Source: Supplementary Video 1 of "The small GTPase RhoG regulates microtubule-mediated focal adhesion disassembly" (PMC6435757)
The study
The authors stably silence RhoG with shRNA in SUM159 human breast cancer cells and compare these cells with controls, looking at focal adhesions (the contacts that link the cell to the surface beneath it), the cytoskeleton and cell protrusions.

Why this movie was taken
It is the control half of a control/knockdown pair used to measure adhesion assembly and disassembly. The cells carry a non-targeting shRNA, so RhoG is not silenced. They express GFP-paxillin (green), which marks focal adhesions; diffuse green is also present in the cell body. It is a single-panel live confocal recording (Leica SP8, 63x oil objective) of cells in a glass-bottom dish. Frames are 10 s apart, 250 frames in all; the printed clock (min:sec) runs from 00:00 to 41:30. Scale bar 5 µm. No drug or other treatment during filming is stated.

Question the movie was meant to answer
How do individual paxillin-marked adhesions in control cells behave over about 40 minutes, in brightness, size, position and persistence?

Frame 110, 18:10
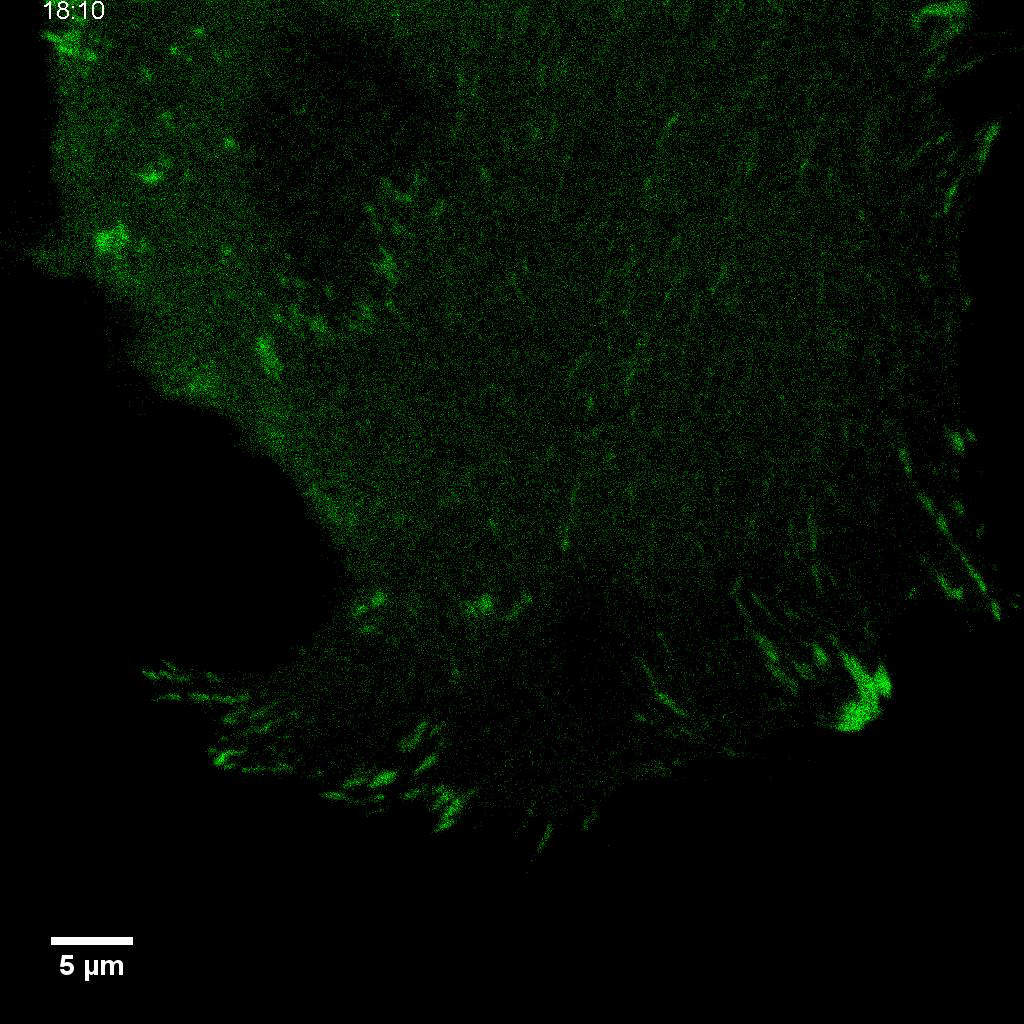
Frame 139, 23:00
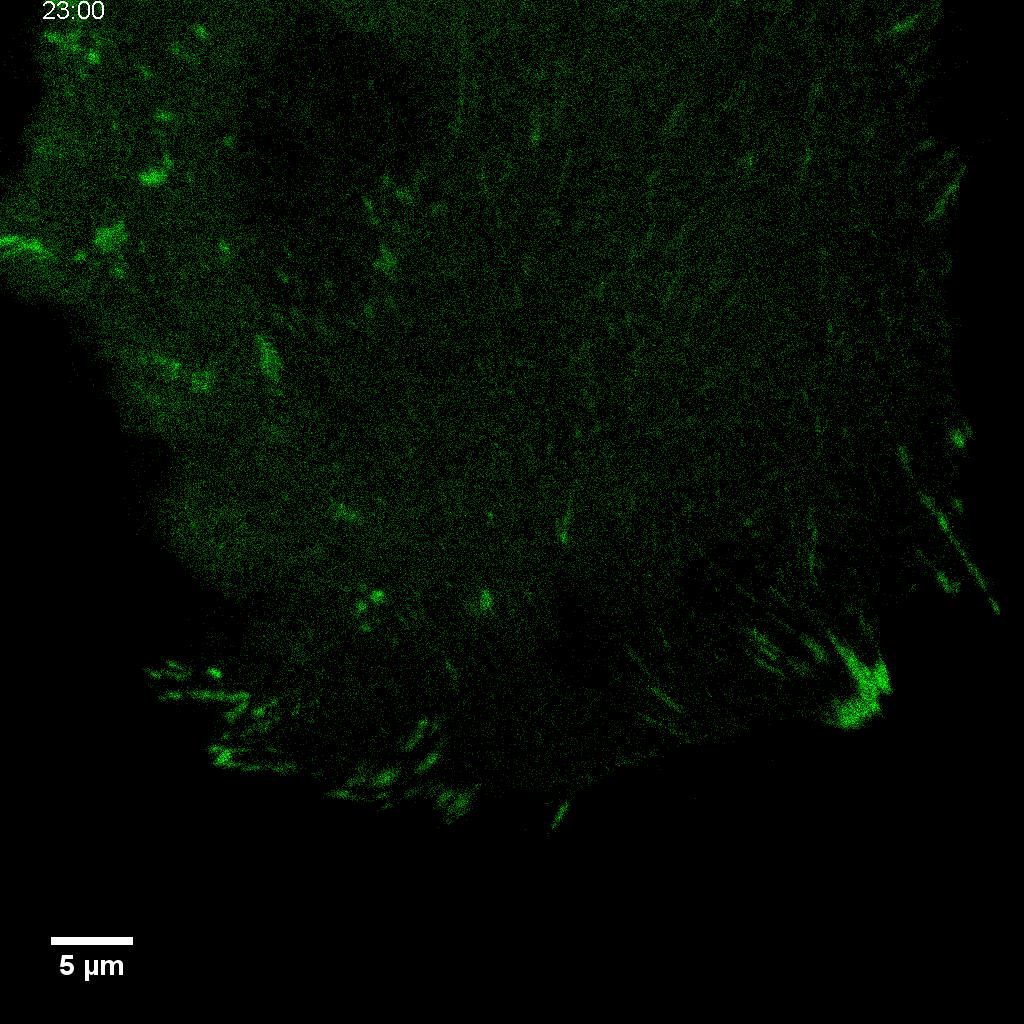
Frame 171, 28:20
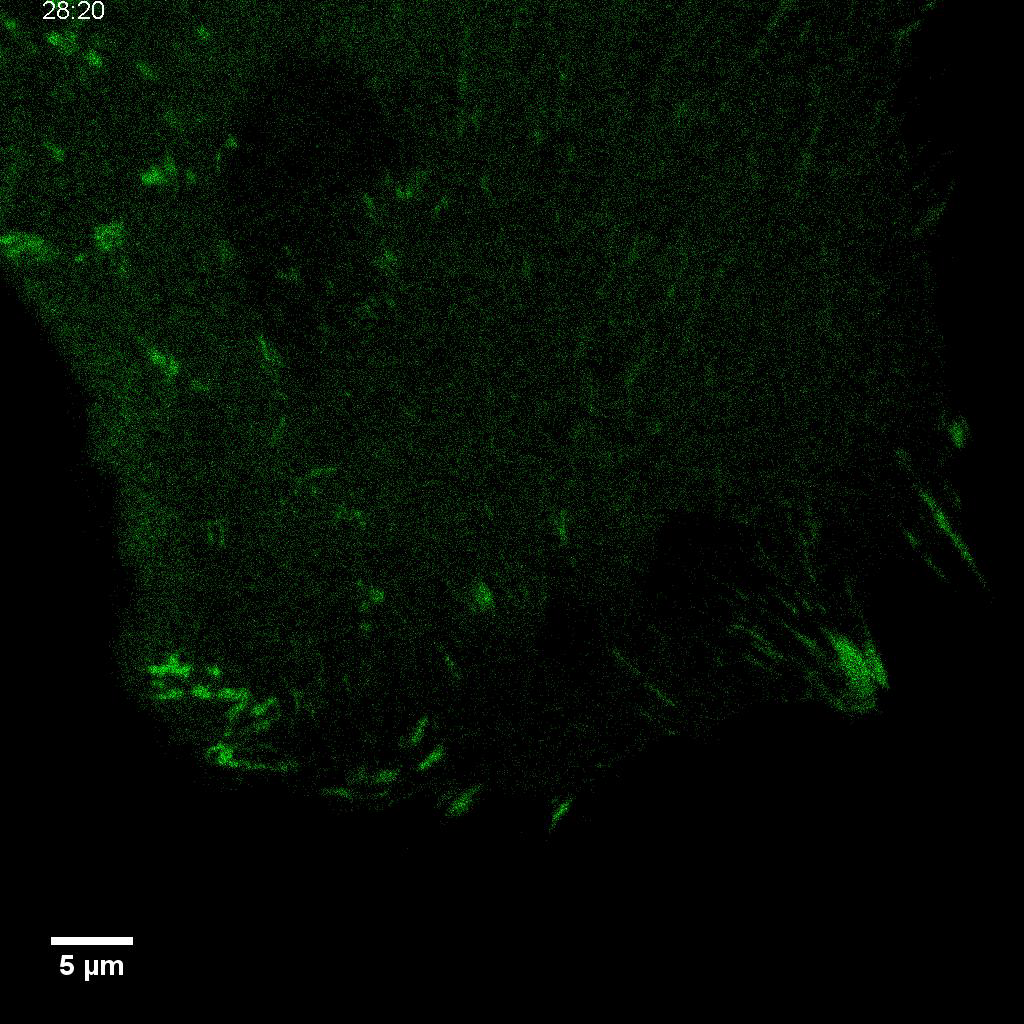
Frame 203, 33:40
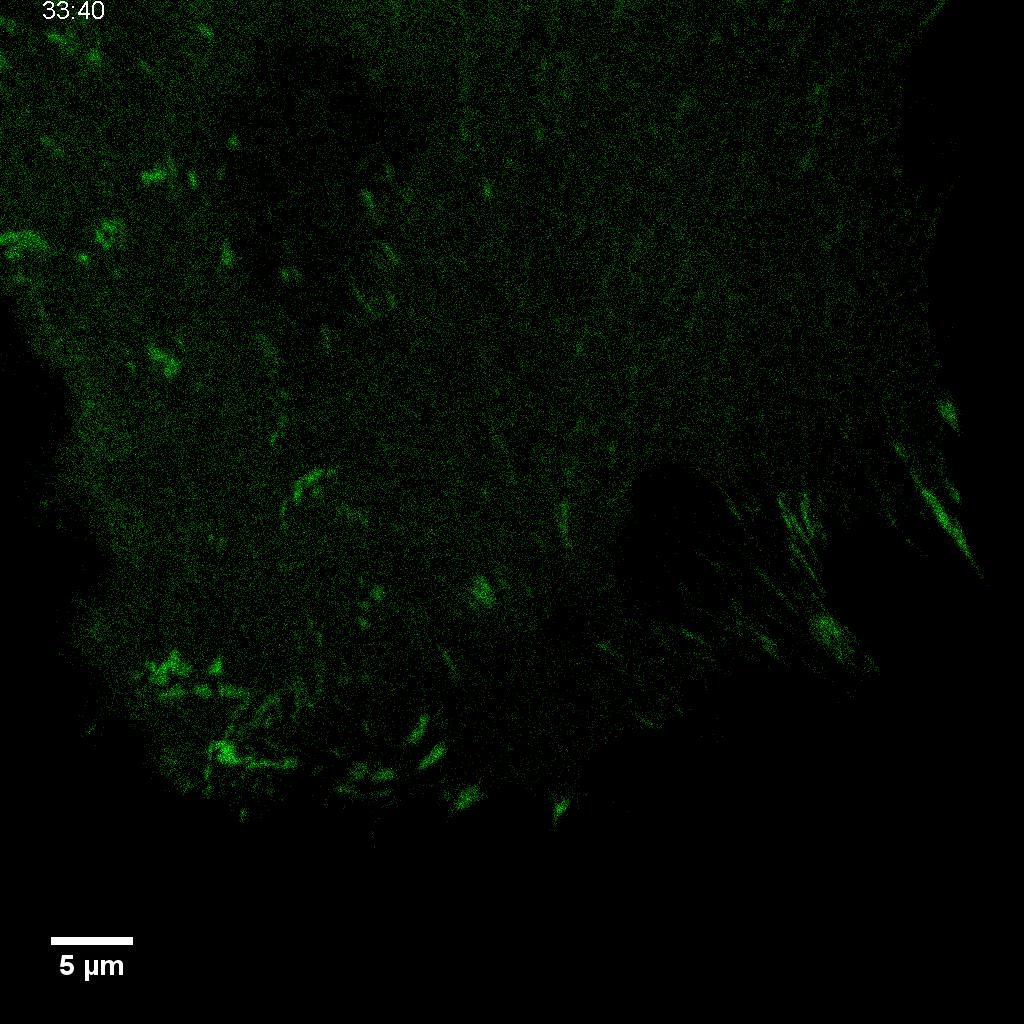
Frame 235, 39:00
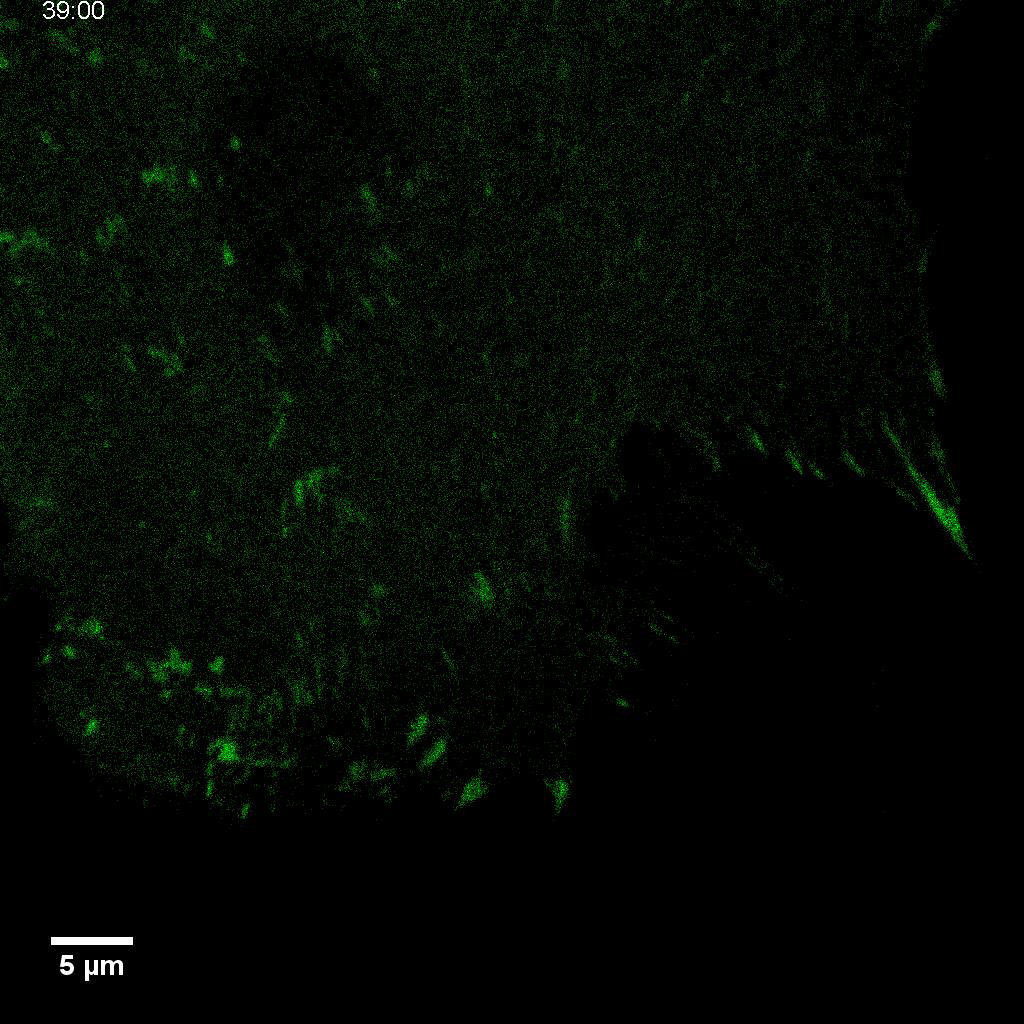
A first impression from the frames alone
An old, faint adhesion strengthens as the probable nucleus reaches it. Seen: a faint dot between flank and oval, visible by about 17:40-18:10, stays nearly fixed. It becomes clearer from about 32:00 and by 41:30 is one of the brightest compact spots in this region, while nearby plaques and the diffuse signal fade. Over this time the rim of the oval moves toward it. Gain against the general dimming is hard to explain by bleaching. Established: perinuclear actin cables joined to the nucleus by LINC complexes can end at adhesions. Inference: arrival of the nucleus, by tension or ventral compression, may reinforce a pre-existing contact. It is a single adhesion, so this is only a candidate.

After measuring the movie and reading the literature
Adhesion beside probable nucleus rebuilds and brightens
A small cell-to-surface contact faded as a dark oval (probably the nucleus) approached, then rebuilt itself about half a micrometre away and more than doubled in brightness, but most other contacts reached by the oval did not strengthen, so the nucleus is not shown to be the cause.

The test that matters came out against the proposed cause. Of 14 paxillin spots on the advancing side that the oval's rim came within 1 µm of, 6 were brighter in the five minutes after than before. Of the five already established, two rose, two fell, and the target was flat at 1.02. A nuclear stain, actin label, z-stack or LINC disruption cannot be had from this file.

The spot itself is real: one contact, in one cell, in one movie. It appears at about frame 98 behind the advancing left edge. From its trough at frames 151-171 to frames 221-241 its background-corrected signal rises 2.2-2.4-fold while the diffuse green falls. Bleaching, saturation, duplicate frames, drift or a focus jump do not account for it.

The description needs two corrections. First, it is not one fixed dot that steadily strengthens. It starts as two touching elements. The upper one brightens until about frame 138, then fades by more than half; from about frame 165 the lower, oval-side one grows about six-fold in fitted amplitude, and the centre shifts half a micrometre. Handover between neighbours and sliding of one adhesion cannot be told apart. Second, while the rim closes from about 2.9 to 0.8 µm the contact rises and then dims. Most of the later gain comes with the rim nearly still beside it.

Its nearest comparable neighbour, a round contact on the same rim, peaks before the oval covers it and then loses nearly half its signal. A plaque near the lower rim fades about four-fold. Over similar intervals 2-5 of 78-106 established contacts double, some far from the oval.

Some measurements lean the other way. The target's rise begins minutes after the rim comes close. Three of five established spots exceeded the median of contemporaneous controls on arrival, and a tiny spot rose more than 94% of them. Spots near a rough outline of the oval kept more signal than distant ones, 0.95 against 0.72, though few were near. The arrival window also misses most of the target's late rise.

No other movie opened tests it: 0 of 3. The oval as nucleus is a reasonable inference. The source paper uses the movie for turnover rates; the text passages, Figs 1-4 and supplement text contain nothing on nuclear contact. The nearest paper links SUN1/LINC to adhesion maturation, without following an adhesion as a nucleus arrives.

Verdict: ordinary interior adhesion remodelling beside the probable nucleus, about 75% likely; cause untested.

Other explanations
1. Arrival of the nucleus reinforces a pre-existing contact, about 8%. For: timing of T, y278 x282 and x221 y175. Against: only 6/14 brighter after arrival; T dims during approach; intensity-distance rank correlation after f105 is -0.69 for T but +0.69 for U, and time does as well or better (+0.84, -0.69), so distance and time are confounded.
2. Focus or tilt change, about 5%. Against: flat sharpness; nearby P1, P2 and F dim over the same frames.
3. Invadopodium or podosome-like core beneath the nucleus, about 8%. For: compact shape, cancer cell, known nuclear contact in melanoma cells (PMC4377574), travelling ring-like paxillin bands in Video 3. Against: no ring at T; no actin or TKS5 marker.
4. Out-of-plane vesicle, about 3%. Against: held its place within about 0.5 µm for over 20 min, forked adhesion-like shape.
5. Bleaching or display scaling: does not explain the gain, since diffuse signal falls.

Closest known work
Nearest: PMC9157646 (opened). Same: links nucleus (SUN1/LINC) to focal adhesion maturation (vinculin, zyxin). Differs: depletion study, no single adhesion followed as a nucleus arrives; paxillin staining intensity unchanged.
PMC4377574 (opened): invadopodia with integrin/paxillin rings indent the nucleus; LINC knockdown makes the adhesion domains more prominent. Differs: actin-core invadopodia, and LINC effect is opposite to simple reinforcement by nuclear coupling.
PMC3206032 (opened): travelling ventral adhesive actin waves containing paxillin; relevant to Video 3, not to T.
PMC3344930 (opened): LINC-mediated actin cap; the passage returned gives no adhesion dynamics.
Left as new: only the description of one two-part adhesion rebuilding beside a probable nucleus (n = 1). None of nine searches showed a paper following one adhesion during nuclear arrival; the search covers titles and abstracts only.

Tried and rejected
Edge-finder for the rim jumped between edges before f135; replaced by an area mask, itself unreliable on the right and lower sides, so R370, M335 and R395 distances were not used. Global survey f151-166 to f231-246: median ratio 0.95 within 2 µm of a hand-placed ellipse (n=15) versus 0.72 beyond 4 µm (n=159): this leans toward the nuclear reading, but the ellipse is rough, n is small and the retracting right side lowers the far group. Arrival test: several of the 14 spots were weak (9 below 1,500 before arrival) and five more crossed too early or late to use; its 5 min window misses most of T's late rise. Fig. 2a not matched to this site. Video 3 rejected as a test.

